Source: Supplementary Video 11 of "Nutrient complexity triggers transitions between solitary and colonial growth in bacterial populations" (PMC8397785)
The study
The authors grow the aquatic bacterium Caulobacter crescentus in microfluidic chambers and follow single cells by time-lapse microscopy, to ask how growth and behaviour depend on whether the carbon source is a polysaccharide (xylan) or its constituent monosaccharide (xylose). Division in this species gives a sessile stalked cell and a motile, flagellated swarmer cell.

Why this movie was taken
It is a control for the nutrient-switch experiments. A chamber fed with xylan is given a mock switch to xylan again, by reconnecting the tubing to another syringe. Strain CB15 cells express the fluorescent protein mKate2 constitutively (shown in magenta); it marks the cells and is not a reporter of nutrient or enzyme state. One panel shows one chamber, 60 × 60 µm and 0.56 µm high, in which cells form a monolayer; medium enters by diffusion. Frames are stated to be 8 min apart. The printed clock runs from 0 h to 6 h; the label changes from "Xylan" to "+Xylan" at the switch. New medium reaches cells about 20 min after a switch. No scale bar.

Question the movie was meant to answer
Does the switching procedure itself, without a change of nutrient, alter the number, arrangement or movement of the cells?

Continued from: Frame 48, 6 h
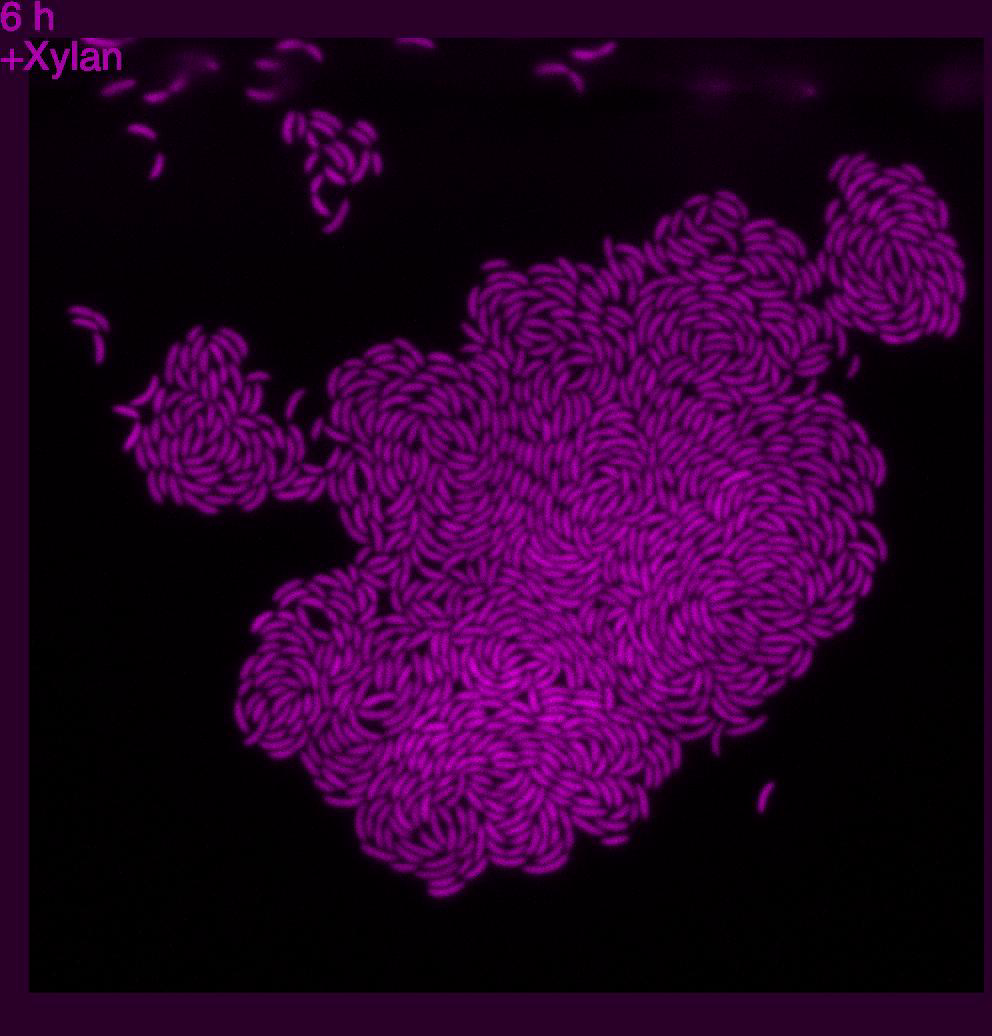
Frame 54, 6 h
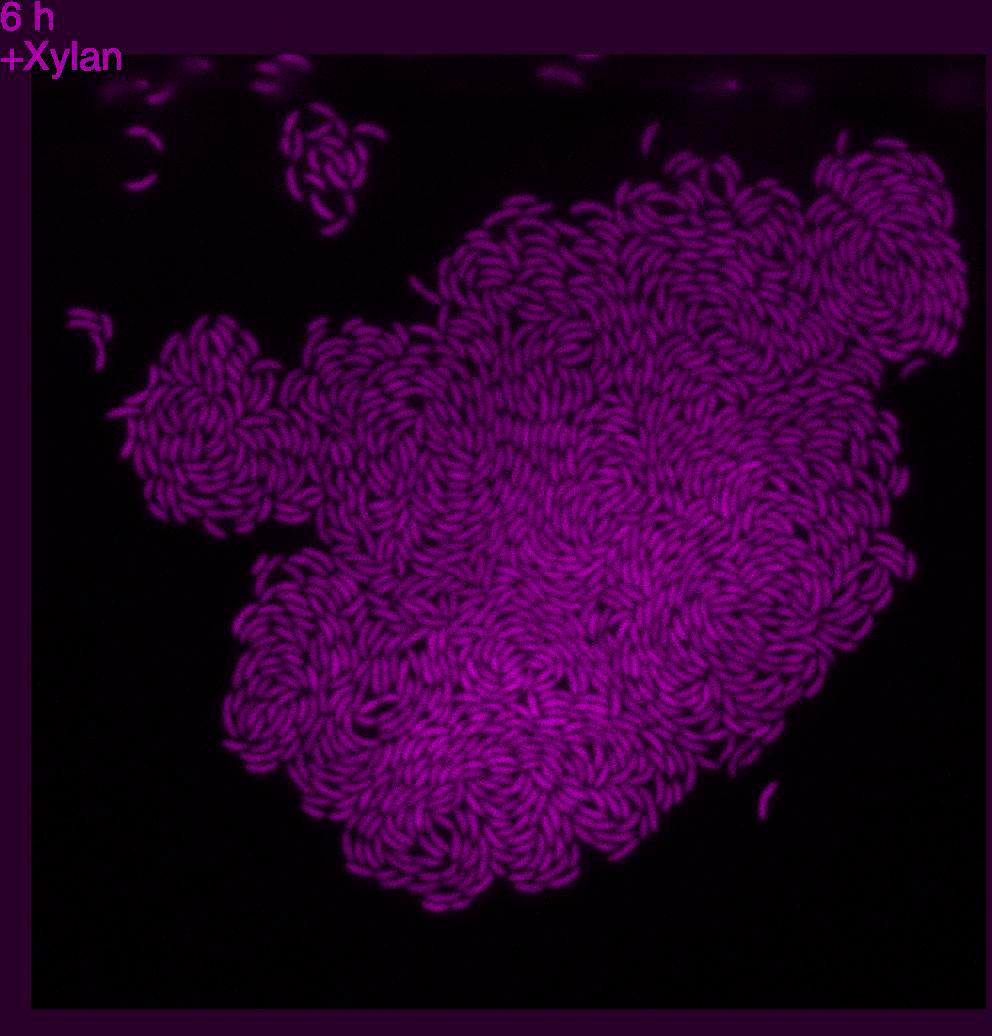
The cells keep growing in place, and the large complex now absorbs both of its neighbours. Dividing cells widen the junctions with the leftmost and far-right groups into broad, packed contacts, and small voids inside the lower left lobe close. Expansion is uneven: the front facing the chamber mouth advances about 4 µm in places, the lowest edge only about 1 µm. Mouth-side cells may receive fresher xylan, or the denser interior may hold back growth elsewhere; outlines alone cannot separate these.

Cells probably also arrive from outside. From mid-interval, singles appear just above the upper front, and most are soon indistinguishable from it, as expected if they join or it overtakes them. One single farther out stays for two frames, then vanishes; another later appears several micrometres away, perhaps the same swarmer.

The lone cell below stays put and lengthens slightly, so it seems attached and growing. The small group near the mouth repacks into a rounder cluster, so its second opening was also temporary. Nothing here suggests delayed dispersal after the mock switch.

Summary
Caulobacter feeds on xylan by cutting it outside the cell and importing the fragments (known from other work); in other polysaccharide degraders, external cutting creates a local pool that neighbours can use [PMC10119383]. Each division also yields a motile swarmer that can stay or leave. Here most newborn cells stayed. At 0 h about 140 cells formed separate groups of a few to a few dozen. Division in place widened these groups and pressed them together: the loose group met its dense neighbour by 1 h, the lowest patch joined the two-lobed group during the 2 h interval, and a two-cell bridge spanned the last narrow gap by 3 h. Motile cells, probably swarmers, appeared and vanished throughout. The study's lineage-tracked movie of this chamber shows that some settled among strangers: one bridge cell had crossed the bay from the loose group's lineage, and a single from the lowest patch's lineages joined the upper front. The mock switch came late in the 4 h interval. Afterwards the complex filled its inner bay at 5 h and absorbed the leftmost and far-right groups at 6 h. Only the small mouth group and a few singles remained apart.

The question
The procedure caused no sustained change that I could see. Tracked cells rose from 136 to about 600 by the switch and about 910 just before 6 h. Doubling took roughly 2.1 h before and 2.4 h after, and expansion slowed further late at 6 h; this mild slowing is as expected of crowding, but a small handling effect cannot be excluded. The groups merged rather than dispersed: compare 3 h with 5 h and 6 h. Small isolated objects stayed at about three to ten after the switch, as before it. In the study's no-carbon switch, by contrast, groups loosen and such objects rise from about five to twenty within two hours, so dispersal on that scale would have been seen. The mouth group and one side of the far-right group loosened briefly near the switch, but the mouth group was already open at 3 h and opened again at 6 h, so handling is not needed to explain it. The answer is clear for gross dispersal or growth arrest, and only partial for subtler effects: this is one chamber, and 8 min frames miss swimming and brief disturbances.

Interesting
First, the mouth group grew slowly, from about eight cells to about twenty, while the far-right group grew from about ten to several dozen. The lineage movie shows the mouth group is a mixture of several founders that each kept few descendants, whereas the far-right group is nearly all one founder's family. Near the mouth, swarmers may escape or xylan fragments wash away. The difference is clear, the cause uncertain. Single-cell elongation rates, with flagellum-less mutants and varied flow, would separate loss from slow growth.

Second, the complex's mouth-facing front advanced faster late on, and at 6 h its lower interior shows mKate2 about 15% brighter than the upper interior. The two were equal at 0 h and the difference remains after subtracting the glow between cells, so fixed uneven illumination is not enough. Slower growth there could dilute the protein less, but focus or light from crowded neighbours could also contribute. I hold this weakly. Elongation rates by position would test it.

Third, curved cells pack into whorls, some around small voids. Cell curvature may steer packing and leave weak spots. The whorls are clear, the role a guess. A straight mutant lacking crescentin, the protein needed for the crescent shape [PMC10873595], grown alongside would test it.

